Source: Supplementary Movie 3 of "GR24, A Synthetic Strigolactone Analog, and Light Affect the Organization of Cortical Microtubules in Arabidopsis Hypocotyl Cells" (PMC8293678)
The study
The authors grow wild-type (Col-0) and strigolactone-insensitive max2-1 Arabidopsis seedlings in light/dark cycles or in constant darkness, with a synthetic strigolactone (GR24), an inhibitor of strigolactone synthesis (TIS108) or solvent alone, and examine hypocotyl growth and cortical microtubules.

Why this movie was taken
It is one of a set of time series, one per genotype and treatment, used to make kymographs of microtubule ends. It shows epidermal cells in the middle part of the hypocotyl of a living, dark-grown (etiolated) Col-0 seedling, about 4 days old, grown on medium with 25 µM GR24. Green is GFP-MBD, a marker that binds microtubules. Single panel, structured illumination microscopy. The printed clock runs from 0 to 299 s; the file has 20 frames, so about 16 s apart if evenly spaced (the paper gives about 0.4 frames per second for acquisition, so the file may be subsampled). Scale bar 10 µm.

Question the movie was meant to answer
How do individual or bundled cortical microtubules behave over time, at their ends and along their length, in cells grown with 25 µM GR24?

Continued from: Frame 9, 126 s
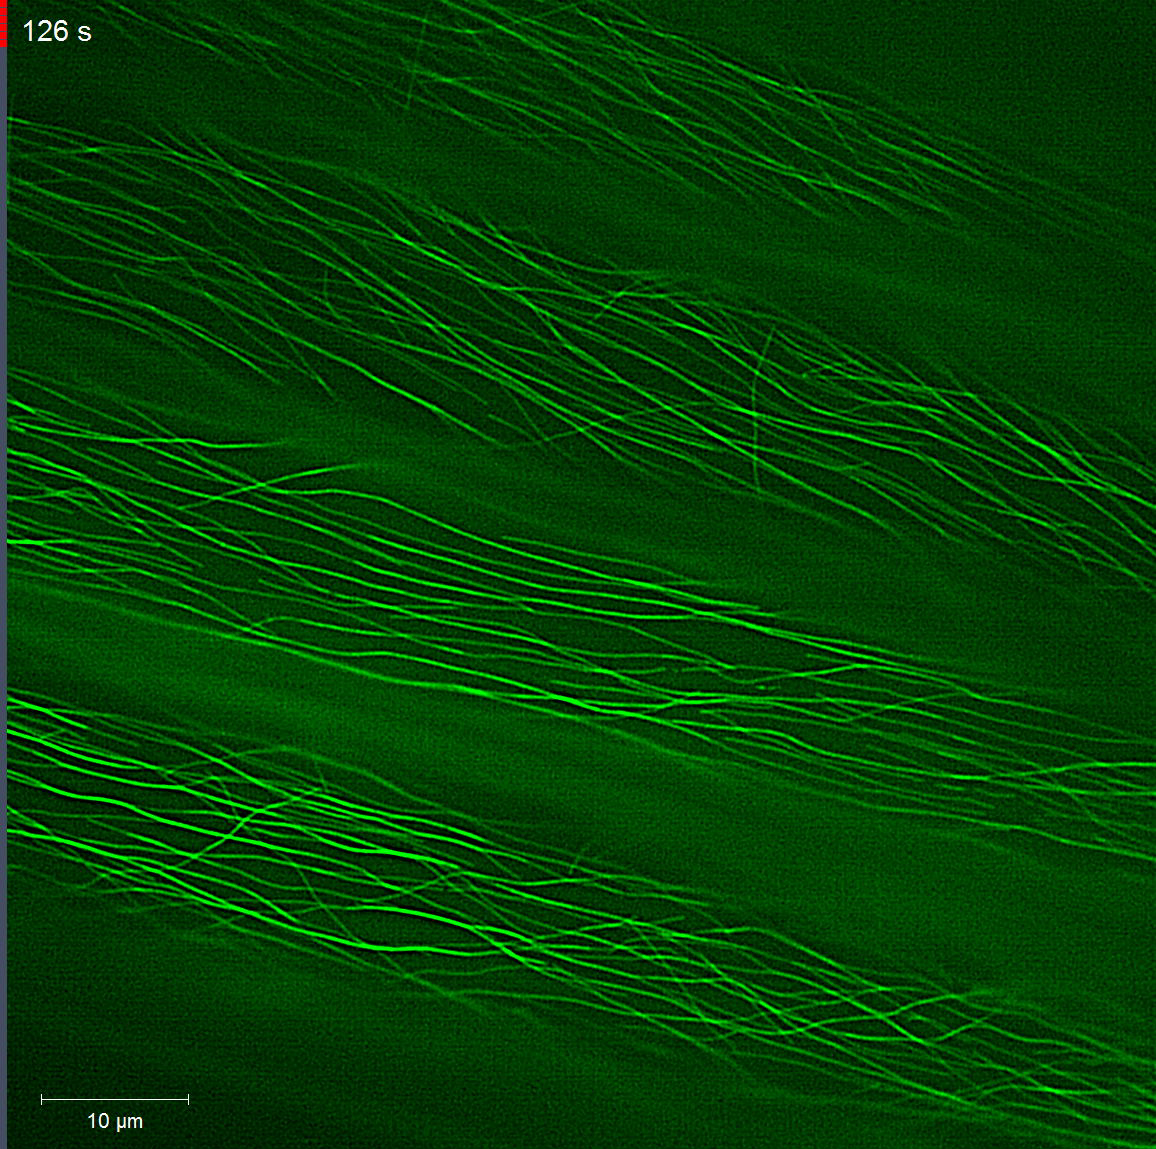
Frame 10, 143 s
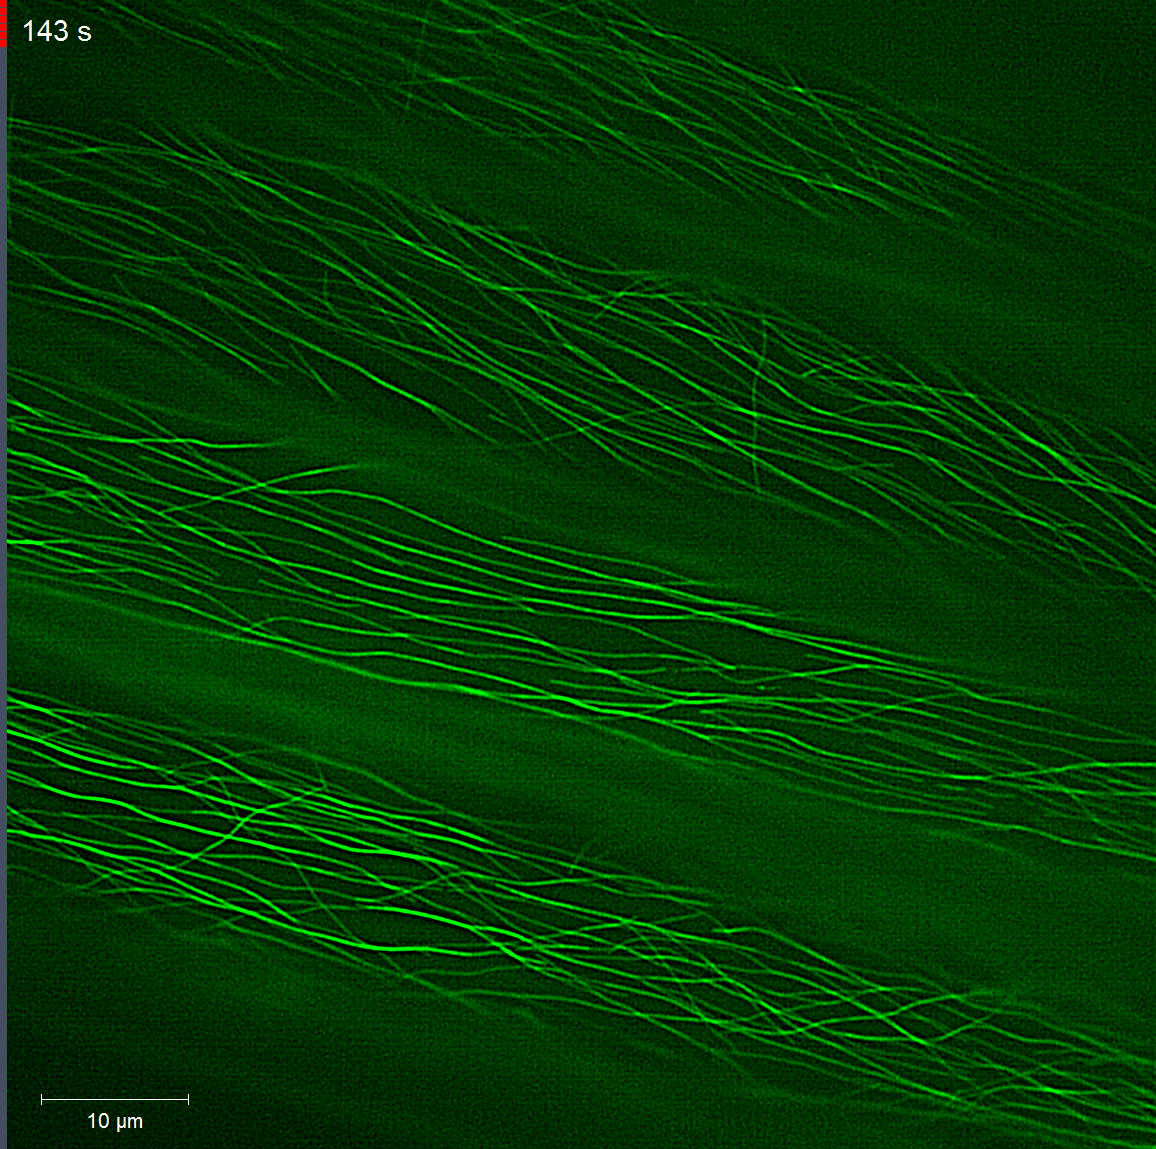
The array keeps adding polymer at individual ends within unchanged tracks. In the third cell, two shallow microtubules lying side by side extend by 1.5–1.8 µm, or 5–6 µm/min, close to their neighbours' direction. Near that cell's upper edge, the lower end of a bright oblique bundle also advances about 1 µm and now reaches the next bright bundle; the outcome is not yet visible.

In the second cell, the steep microtubule gains about 1 µm at most, but its curved upper stretch straightens and swings sideways by a similar amount while the lower part stays put. The growing end was therefore probably not firmly attached to the cortex, which weakens my suggestion at 111 s that attachment bent it.

In the lowest cell, the line shortening at the upper edge loses another 2–3 µm of its bright stretch, while the thinner filament on the same track advances about 1.5 µm more. One bundle member is probably depolymerising beside a partner that is still growing, so the track outlasts its members. The steep crossings remain without a visible cut.

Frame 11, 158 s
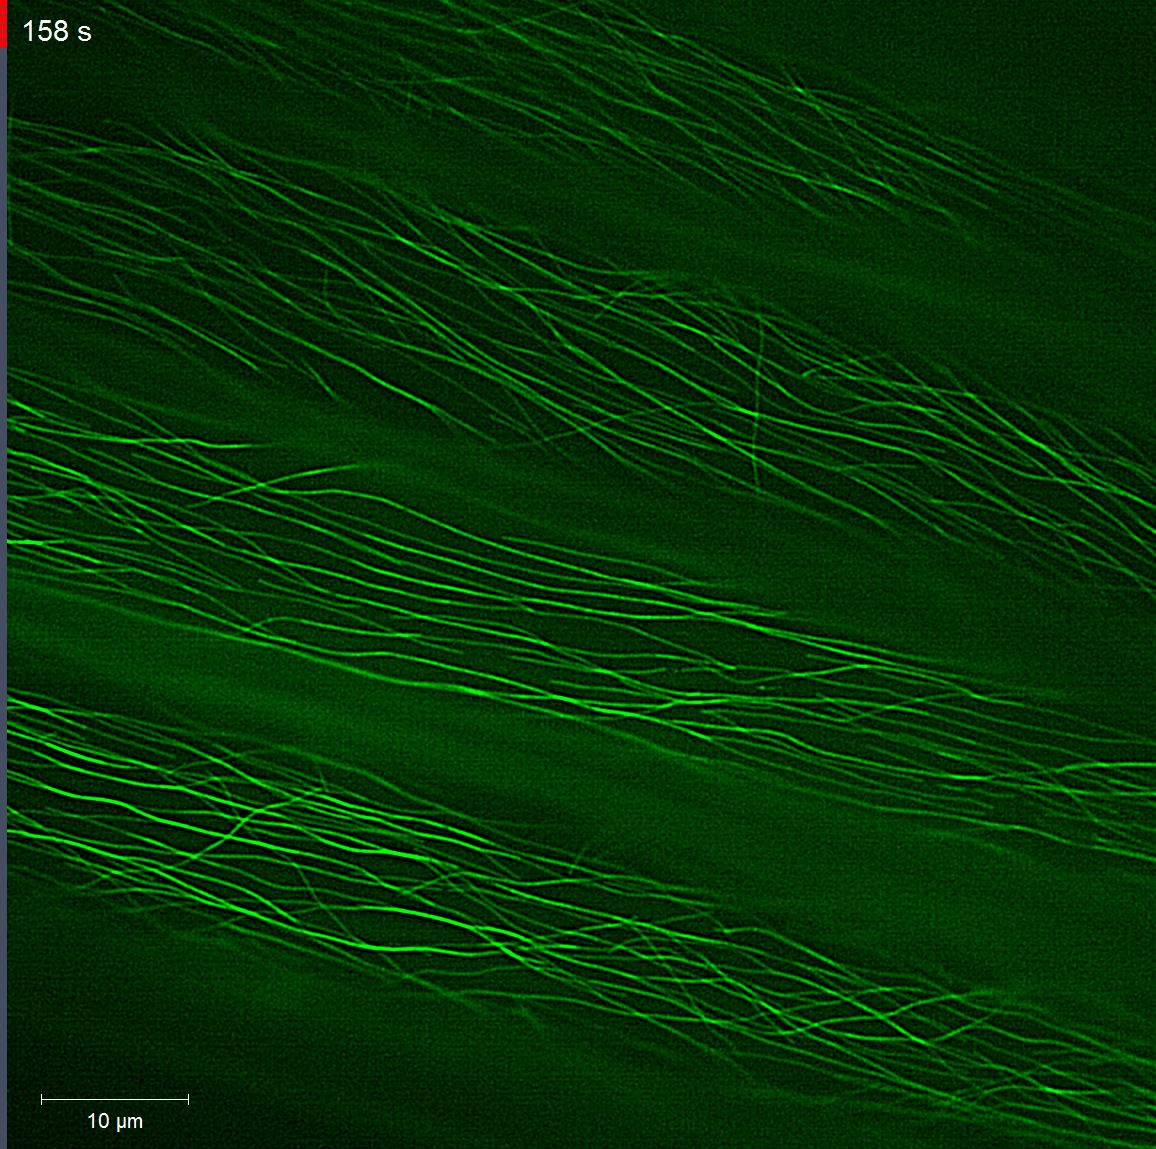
The array has now lost polymer in two different ways. In the top cell, the steep microtubule keeps the lower piece carrying the end that had grown, but at least 4 µm of the stretch behind it disappears within 15 s, up to about where it crosses brighter bundles. That is too fast for a minus end, so a cut near the crossing, followed by shrinkage from the new plus end, is the likeliest explanation. Katanin cuts at plant crossovers do leave a new plus end that first shrinks rapidly (PMC8211667). No cut is resolved here, and partial detachment from the cortex could look similar.

Near the third cell's upper edge, the bright oblique bundle's lower end, which reached the next bundle at 143 s, has withdrawn by roughly 1.5–2 µm. That suggests a plus end that switched to shrinkage after the encounter, the commonest route to catastrophe in Arabidopsis leaf and cotyledon epidermis (PMC4715342), but one event cannot exclude a spontaneous switch.

In the same cell, a shallow end gains about 1.3 µm and closes on a bundle. The second cell's steep microtubule changes little in length, and the lowest cell's slant keeps its crossings, so crossing alone does not dictate loss.

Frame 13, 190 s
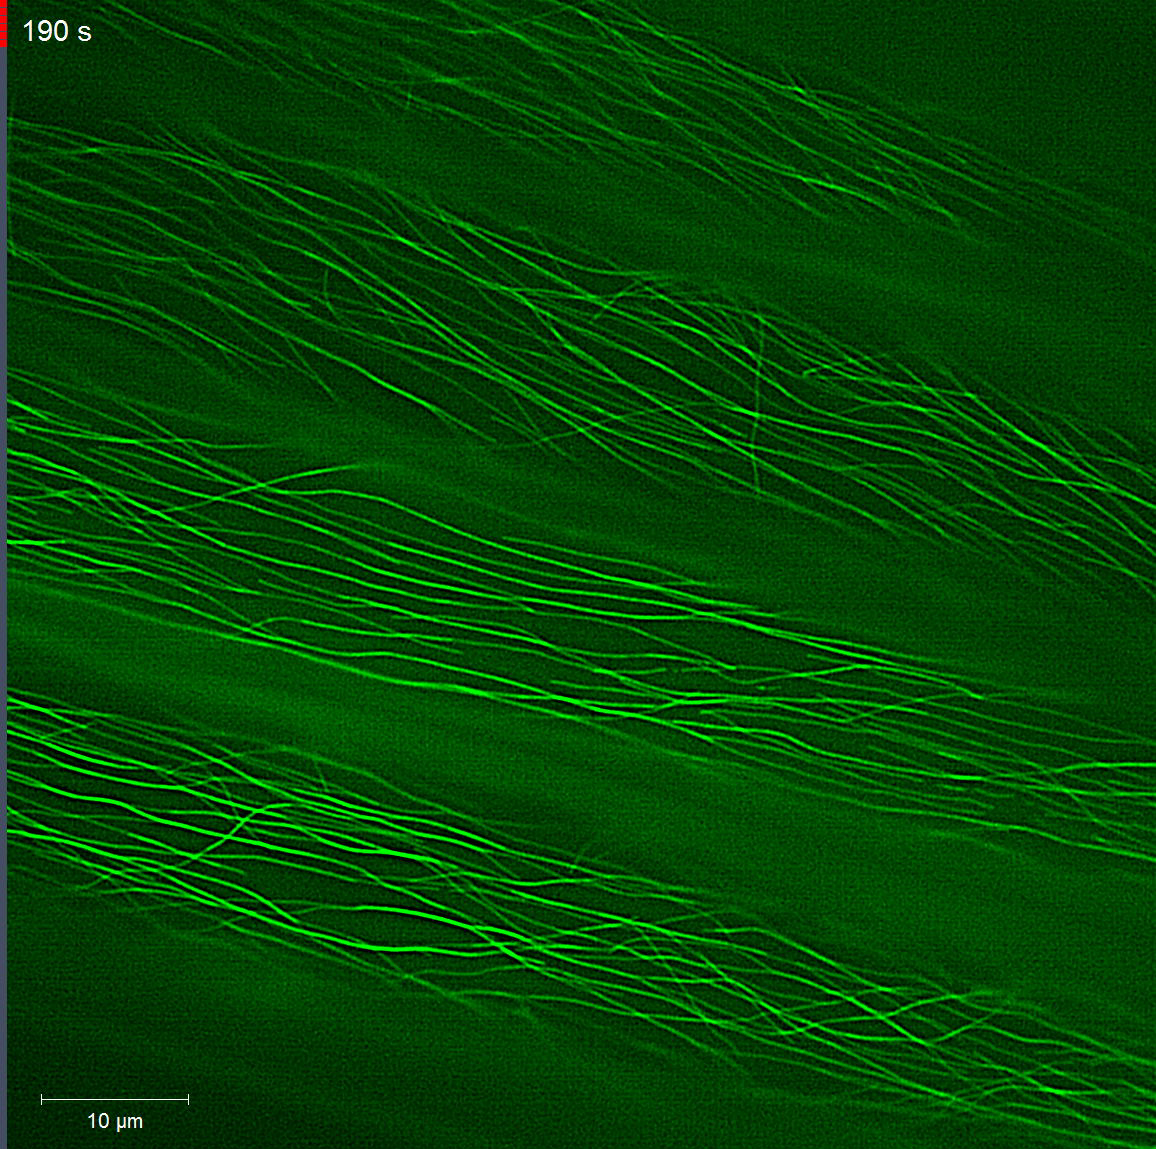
The array is now losing several oblique microtubules while also rebuilding an end it recently lost. In the third cell, the oblique microtubule that met the bundle below it at 111 s had stayed in contact for about 45 s; by 174 s it has lost about 7 µm, at roughly 26 µm/min. A pause at a barrier before catastrophe is typical of encounter-based loss in other Arabidopsis epidermis (PMC4715342).

In the lowest cell, the thin slanting microtubule first withdraws about 2 µm from the lower lens member, by 174 s, and its remaining 5 µm or so is gone by 190 s. Loss that begins at the end that had grown fits plus-end catastrophe better than a cut at the upper crossing. Crossing therefore did not protect it.

Near the third cell's upper edge, the bright oblique bundle's lower end regrows about 2 µm in 32 s and reaches its neighbour again, which looks like rescue.

The upper stretch of the lowest cell's oblique bundle no longer slants past its neighbours but bends into their direction. Its tip probably either zippered alongside them or shrank and regrew aligned. The second cell's steep microtubule barely changes.

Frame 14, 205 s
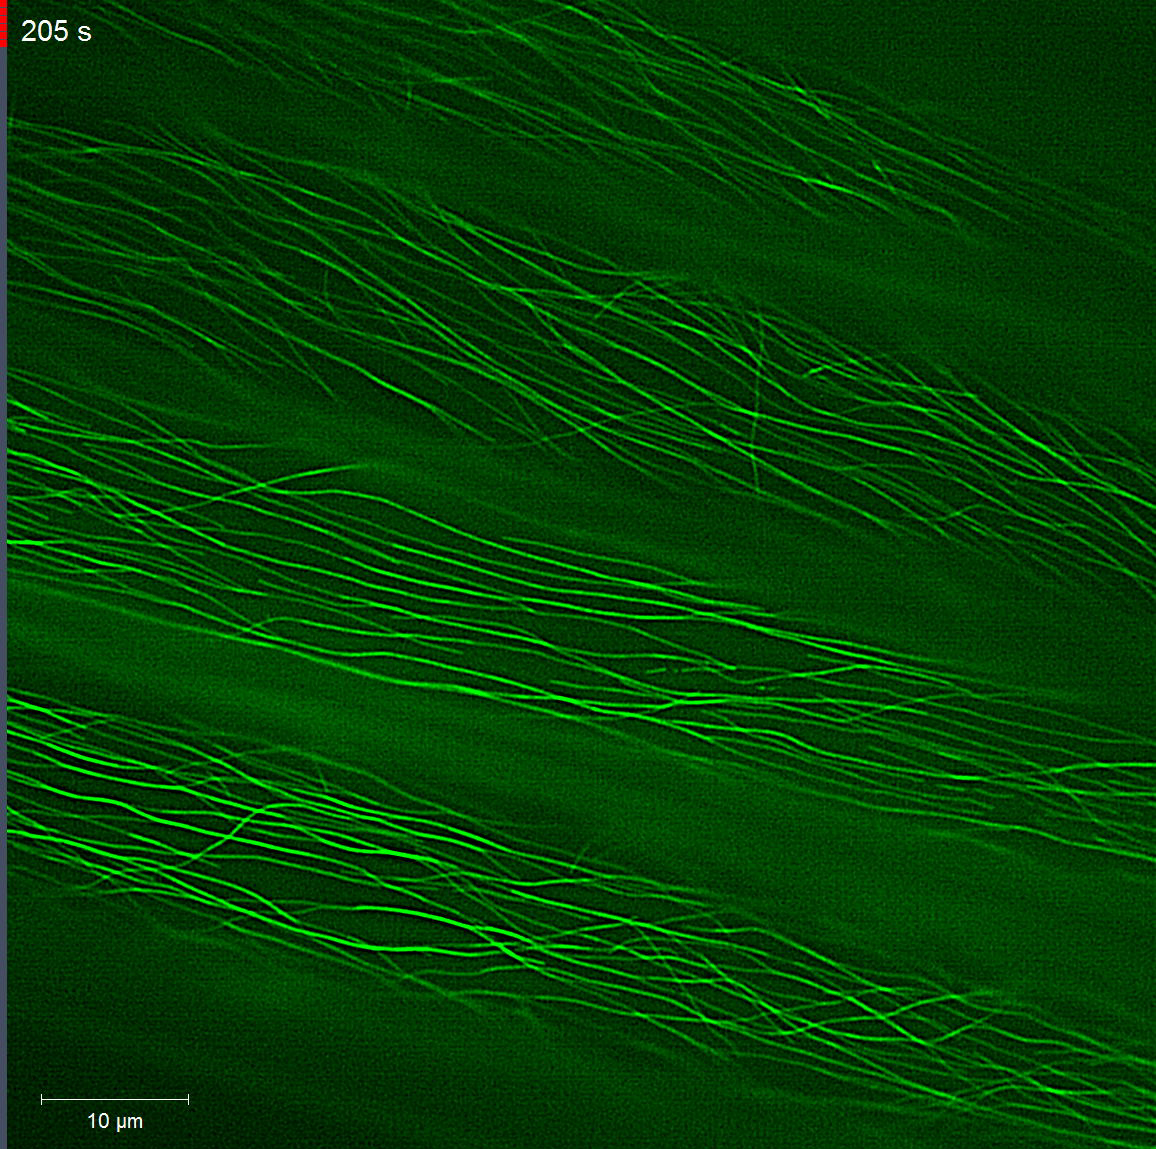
The array is now carrying one oblique end past the neighbour that had stopped it, while losing aligned polymer elsewhere. Near the third cell's upper edge, the bright oblique bundle's lower end advances almost 3 µm in 15 s, about 11 µm/min, and now lies beyond the neighbour it met at 143 and 190 s. The same contact can therefore end in withdrawal or in crossover. The step is fast for one plus end, so a faint filament already beyond the neighbour may account for part of it.

In the same cell, a faint microtubule lying nearly parallel to its neighbours loses about 3.5 µm from one end in 15 s, while its opposite, brighter end holds its place. That is roughly 14 µm/min, too fast for typical minus-end loss, so it is probably a plus end in catastrophe. The small gaps farther along its line were there before and do not move, so they need not be new cuts.

The second cell's steep microtubule keeps its length and crossings, and the lowest cell's slant has not regrown across the lens-shaped pair. One discordant filament persists while an aligned one shrinks, so orientation alone does not decide which microtubules are lost.

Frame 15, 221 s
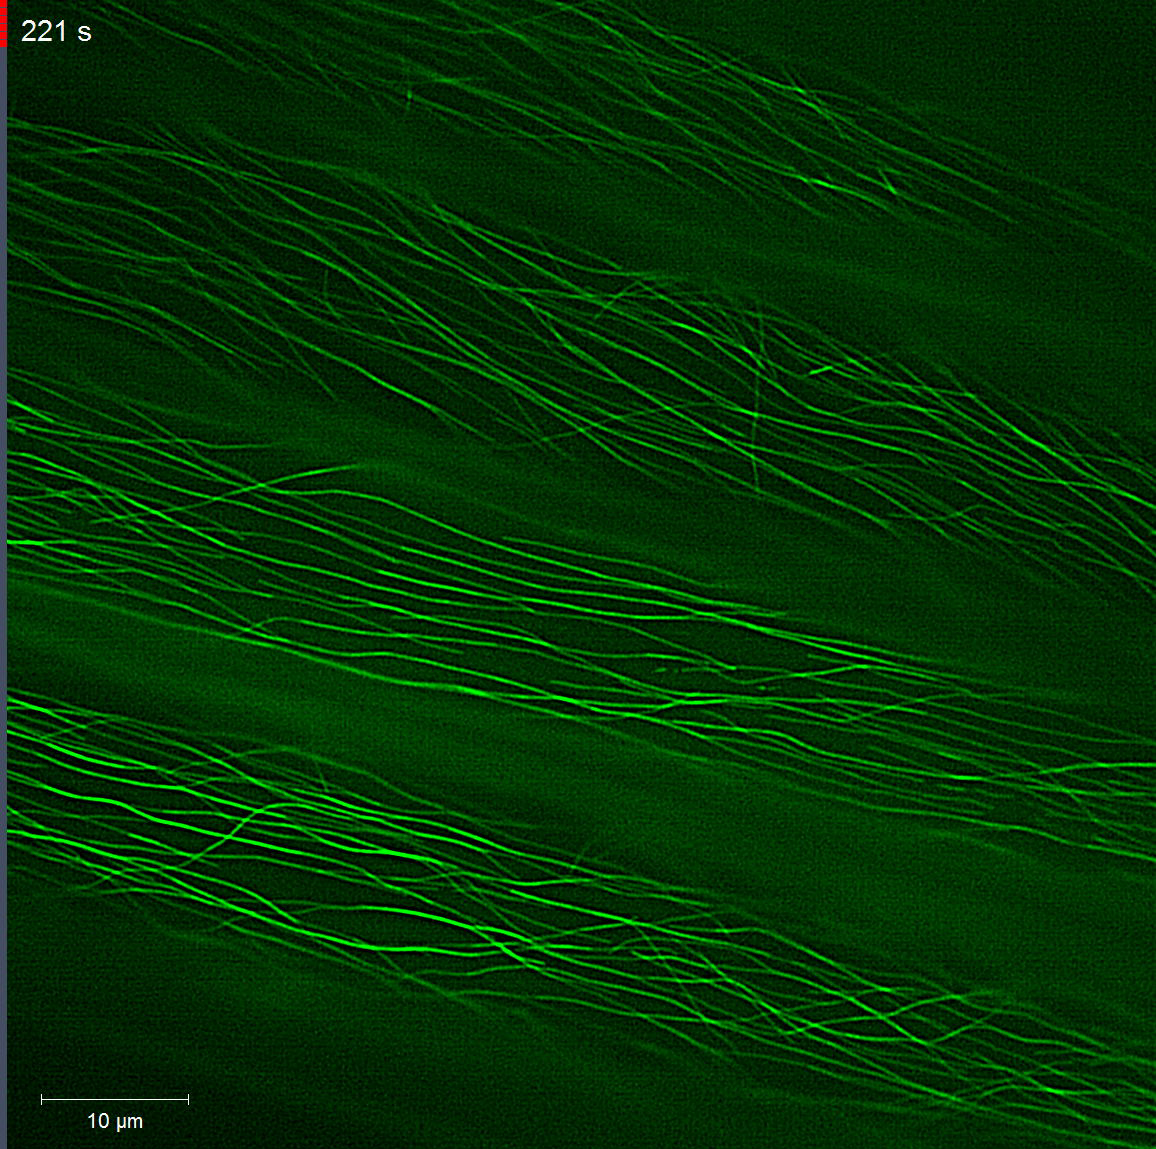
The array is still gaining and losing polymer at individual ends. Near the third cell's upper edge, the lower end of the bright oblique bundle advances another 1.5 µm or so, about 6 µm/min, and now lies about 4 µm past the neighbour it had met. Steady advance at an ordinary growth rate supports a real crossover by a plus end rather than chance overlap with another filament.

In the same cell, the oblique microtubule that had shrunk away from the bundle by 174 s regrows by almost 2 µm, back along its old line. Rescue or renewed growth is thus restoring polymer where it was lost.

The faint aligned microtubule loses only about 0.6 µm more, from the same end that had been shrinking, while its brighter end still holds. The end has probably slowed or paused; with frames 16 s apart, a brief loss followed by a stop would look the same. The pieces beyond the gaps stay in line, and no new cut is visible.

The second cell's steep microtubule hardly changes, the lowest cell's lost slant has not returned, and the long bundles keep their paths.

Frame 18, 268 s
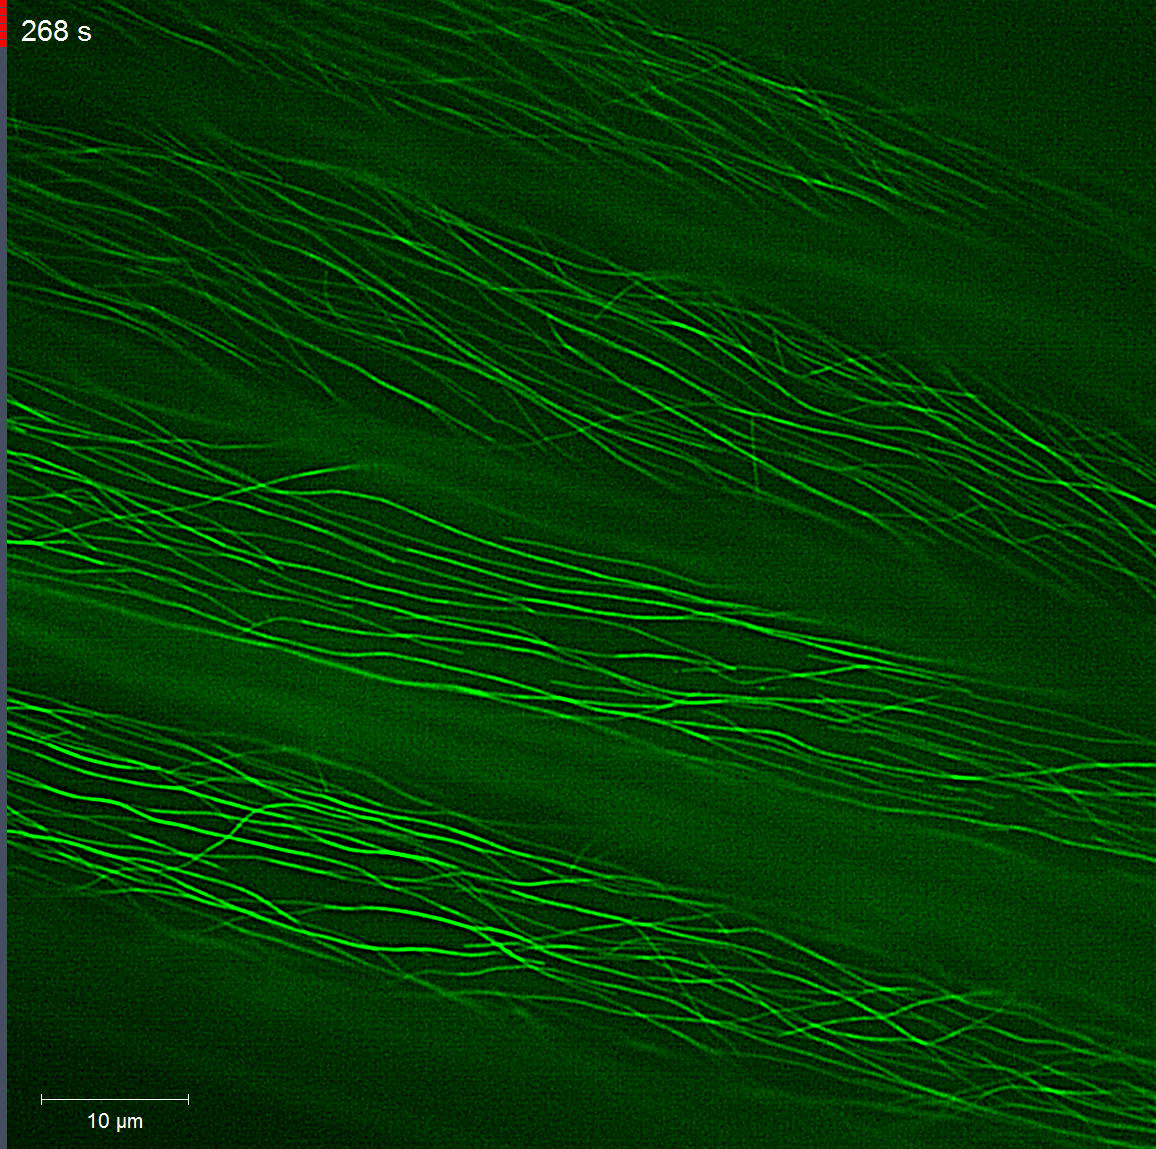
The array has collapsed and begun to rescue the discordant microtubule that had seemed most stable. In the second cell, the steep microtubule loses about 8 µm from its upper end by 237 s, roughly 30 µm/min, and about 1 µm more by 252 s, leaving about 3.6 µm while its lower end stays put. By 268 s that end has regrown about 1.5 µm and again reaches the oblique bundle. Loss and regrowth at the end that had grown fit catastrophe and rescue of a plus end with a held minus end. Its near-constant length from 158 to 221 s was therefore a pause.

Nearby in the same cell, a short, steep microtubule appears by 237 s and lengthens downward by 2–3 µm, so discordant polymer is also being made. In the top cell, the piece left after the loss at 158 s is gone by 237 s.

Near the third cell's upper edge, the bright oblique bundle's lower end advances about 4 µm, near 5 µm/min, and merges with a bundle farther along; the shallow merger suggests bundling. That cell's regrowing oblique microtubule adds about 3 µm. The long tracks persist, so opposite fates coexist without reorienting the arrays.

